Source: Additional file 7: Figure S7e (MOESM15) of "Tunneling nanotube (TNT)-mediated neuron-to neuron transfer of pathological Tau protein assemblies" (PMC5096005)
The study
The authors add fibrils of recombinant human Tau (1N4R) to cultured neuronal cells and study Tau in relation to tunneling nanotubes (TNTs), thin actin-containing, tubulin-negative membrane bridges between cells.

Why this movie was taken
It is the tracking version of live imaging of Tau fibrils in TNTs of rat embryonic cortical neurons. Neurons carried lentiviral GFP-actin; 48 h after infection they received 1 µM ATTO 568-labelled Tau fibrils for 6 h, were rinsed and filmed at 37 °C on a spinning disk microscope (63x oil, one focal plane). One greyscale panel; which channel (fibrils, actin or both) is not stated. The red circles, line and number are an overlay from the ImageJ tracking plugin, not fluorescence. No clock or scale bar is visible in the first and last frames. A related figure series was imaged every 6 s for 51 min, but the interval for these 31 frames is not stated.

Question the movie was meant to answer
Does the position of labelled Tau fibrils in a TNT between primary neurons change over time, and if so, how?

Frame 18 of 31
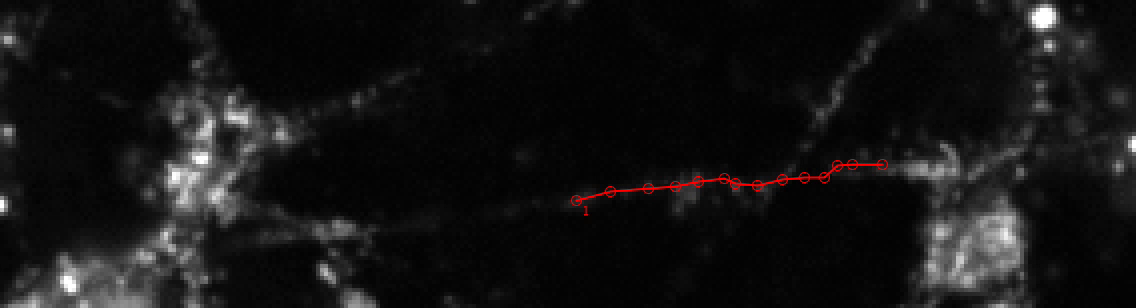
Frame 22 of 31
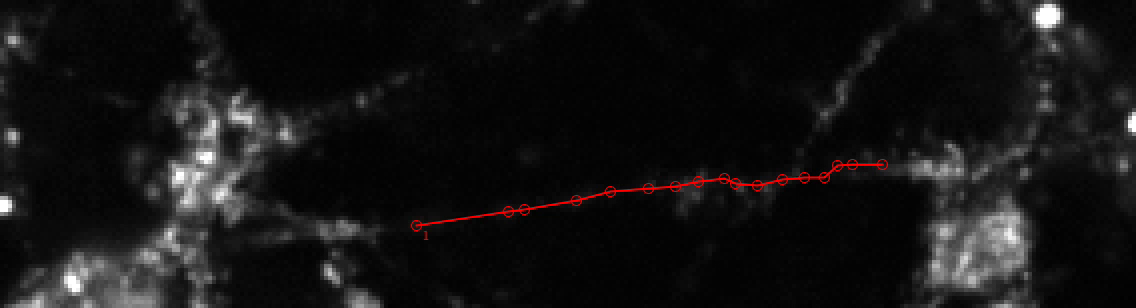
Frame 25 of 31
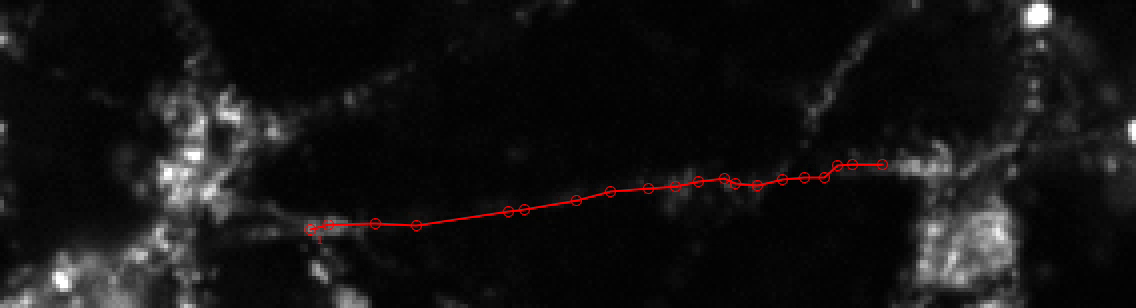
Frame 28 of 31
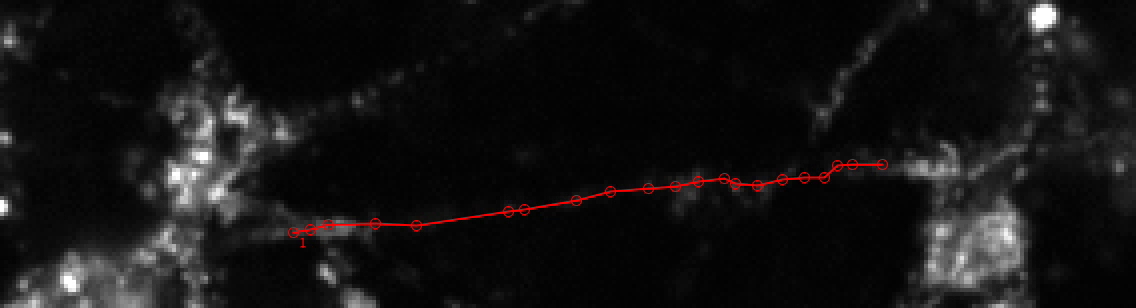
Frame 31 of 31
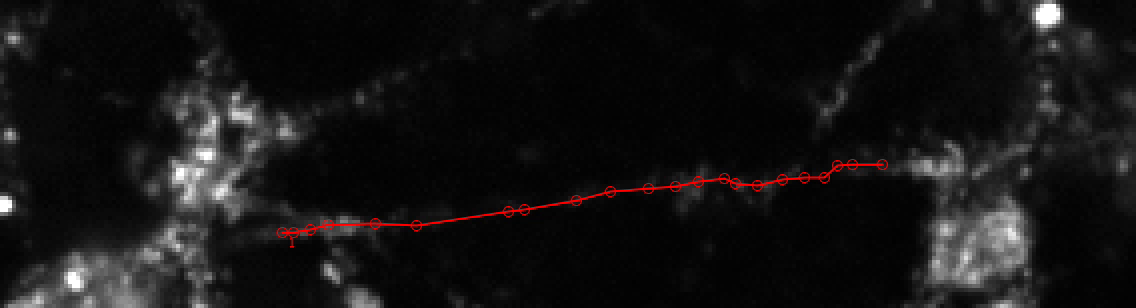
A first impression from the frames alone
At least two Tau particles move in the same direction on one bridge at different speeds. Seen (earlier notes on the untracked version): after the frame 22 jump a fainter spot leaves a standing bead around frame 25 and moves toward the cluster, then slows, while the tracked spot is far ahead. Brief extra spots also flashed behind the cargo in frames 15-18. No clear reversal was found for either. Inference: shared direction with independent timing argues against bridge-wide sliding or uniform membrane flow and suggests one-way tracks with separately regulated motors. Actin filaments with uniform polarity would give this, and so would uniformly oriented microtubules if the bridge is a neurite.

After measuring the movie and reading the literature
Two Tau spots share one bridge, timed separately
On one thin bridge between neurons, two spots of labelled Tau appear to move the same way at different times, but the second is faint, some weak signals go the other way, and the film cannot show which track or motor carried them.

What is missing comes first. The claim of one-way tracks with separately regulated motors needs live tubulin, motor or actin perturbation, and a direction count over many bridges. None can be run: the files hold 2 bridges with moving Tau, one in neurons and one in CAD cells. The kymograph of this very bridge, Fig. S7f, could not be displayed. A test for a general leftward bias came out negative: without the slow spot, leftward paths score inside or near the shuffled range.

What is seen is narrower. The untracked movie shows the same 31 frames, and fixed structures are steady after registration. The kymograph recovers the known cargo, including its pause at 176-178 in frames 10-14. A fainter spot stands at 124-126 in frames 22-24, passes 123, 116 and 111 in frames 25-27, and stops at 110-113. Meanwhile another spot was at 102 and 94 in frames 22-23. So 2 spots on 1 bridge move leftward at different times, and sliding of the whole bridge does not explain it. A path search picks the slow track with a score above all 40 frame shuffles (96.0 against at most 90.7).

Measurements against it: at a stricter threshold the slow spot is detected in only 5 of 10 frames; frame 24 is below the off-bridge maximum and frame 21 is nearly empty; the search settings were chosen after seeing the spot. The tracker makes its largest step, 24 pixels, at frames 21-22, so which later spot is the original cargo is uncertain. Weak rightward excursions exist: 102 to 106 in frames 22-24 without matching actin, and slower features near actin nodes, where the correlation is too low to prove bleed-through. The flashes in frames 15-18 have no direction.

On the CAD bridge, one spot goes from 69 to about 146 (half-pixels) in frames 2-14 and a later one from 81 to 177 in frames 15-40. That kymograph was not drift-corrected and also holds faint streaks the other way. The paper's Fig. S7c shows a second parallel streak, undiscussed.

Separate stop-and-go cargo is ordinary for motors on actin or microtubules (established knowledge). My estimated moving speeds, 9-15 um/min, exceed the roughly 3 um/min the authors call actin-like, so a neurite remains possible. One-way transport within thin neuronal tubes was inferred in PMC6341166. What is left as new is one example of two-cargo timing; mechanism is untested.

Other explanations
1. Tracker identity switch (about 35%): the slow spot is the original cargo pausing and the circle hopped to another spot. For: the 24 px step between frames 21 and 22 is the largest in the track. Against: a faint spot at 112 in frame 21 gives the fast one an even pace. Flux does not decide (630 in frame 20; 311 fast and 358 slow in frame 22). This changes who is who, and still leaves two spots.

2. Bead fluctuation or unrelated blinking spots joined by eye (about 20%). For: low signal, missed frames, many single-frame flashes. Against: positions 123, 116, 111 in three consecutive frames with the remnant bead still present, and the shuffle test.

3. Stage or whole-bridge motion (<5% for the slow spot). Against: registration and fixed beads. In CAD cells two puncta step back together between frames 25 and 27 (125 to 114; 174 to 163 half-px), which suggests shared motion there.

4. Microtubule transport in a neurite (about 50%, compatible with the main reading). For: moving speeds of 9-15 um/min exceed the roughly 3 um/min the paper calls actin-like. Against: scale and interval are estimates. Tubulin was not shown live.

5. Membrane flow with local trapping (about 10%): not excluded.

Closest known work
Nearest: PMC6341166 (opened in passages). Neuronal TNTs are bundles of thin tubes with parallel actin; it infers unidirectional transport per tube and reports unidirectional mitochondrial puncta in an SH-SY5Y TNT at 0.05 um/s (about 3 um/min). Left as new here: only the timing of two Tau puncta on one primary-neuron bridge, n = 1. No such two-cargo comparison appeared in the passages read.

PMC5096005 (source, opened in passages): same movie; parallel streaks plotted for CAD cells.

PMC7721367 (opened in passages): Tau aggregates in TNTs; no two-particle timing in the passages read.

PMC11011538 (abstract opening only): bidirectional mitochondrial transport in B-lymphoma nanotubes.

PMC4789229 (abstract opening only): fibrils of other proteins transported by axons in both directions.

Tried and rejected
Drift: rejected by registration. Bead flicker: made unlikely, not excluded, by excess images, off-bridge null and shuffled path search. General leftward bias: not shown; windows without the slow spot gave scores inside or near the shuffle range. Flux matching across frames 20-22: inconclusive. Frame matching of the MOESM13 red channel to MOESM14 failed (best matches scattered), so Tau and actin were aligned by frame number only. Fig. 6b circles could not be matched to frames by time stamp and are not used as evidence. The CAD kymograph was not drift-corrected (whole-field shift up to about 5 px) and had no shuffle test.

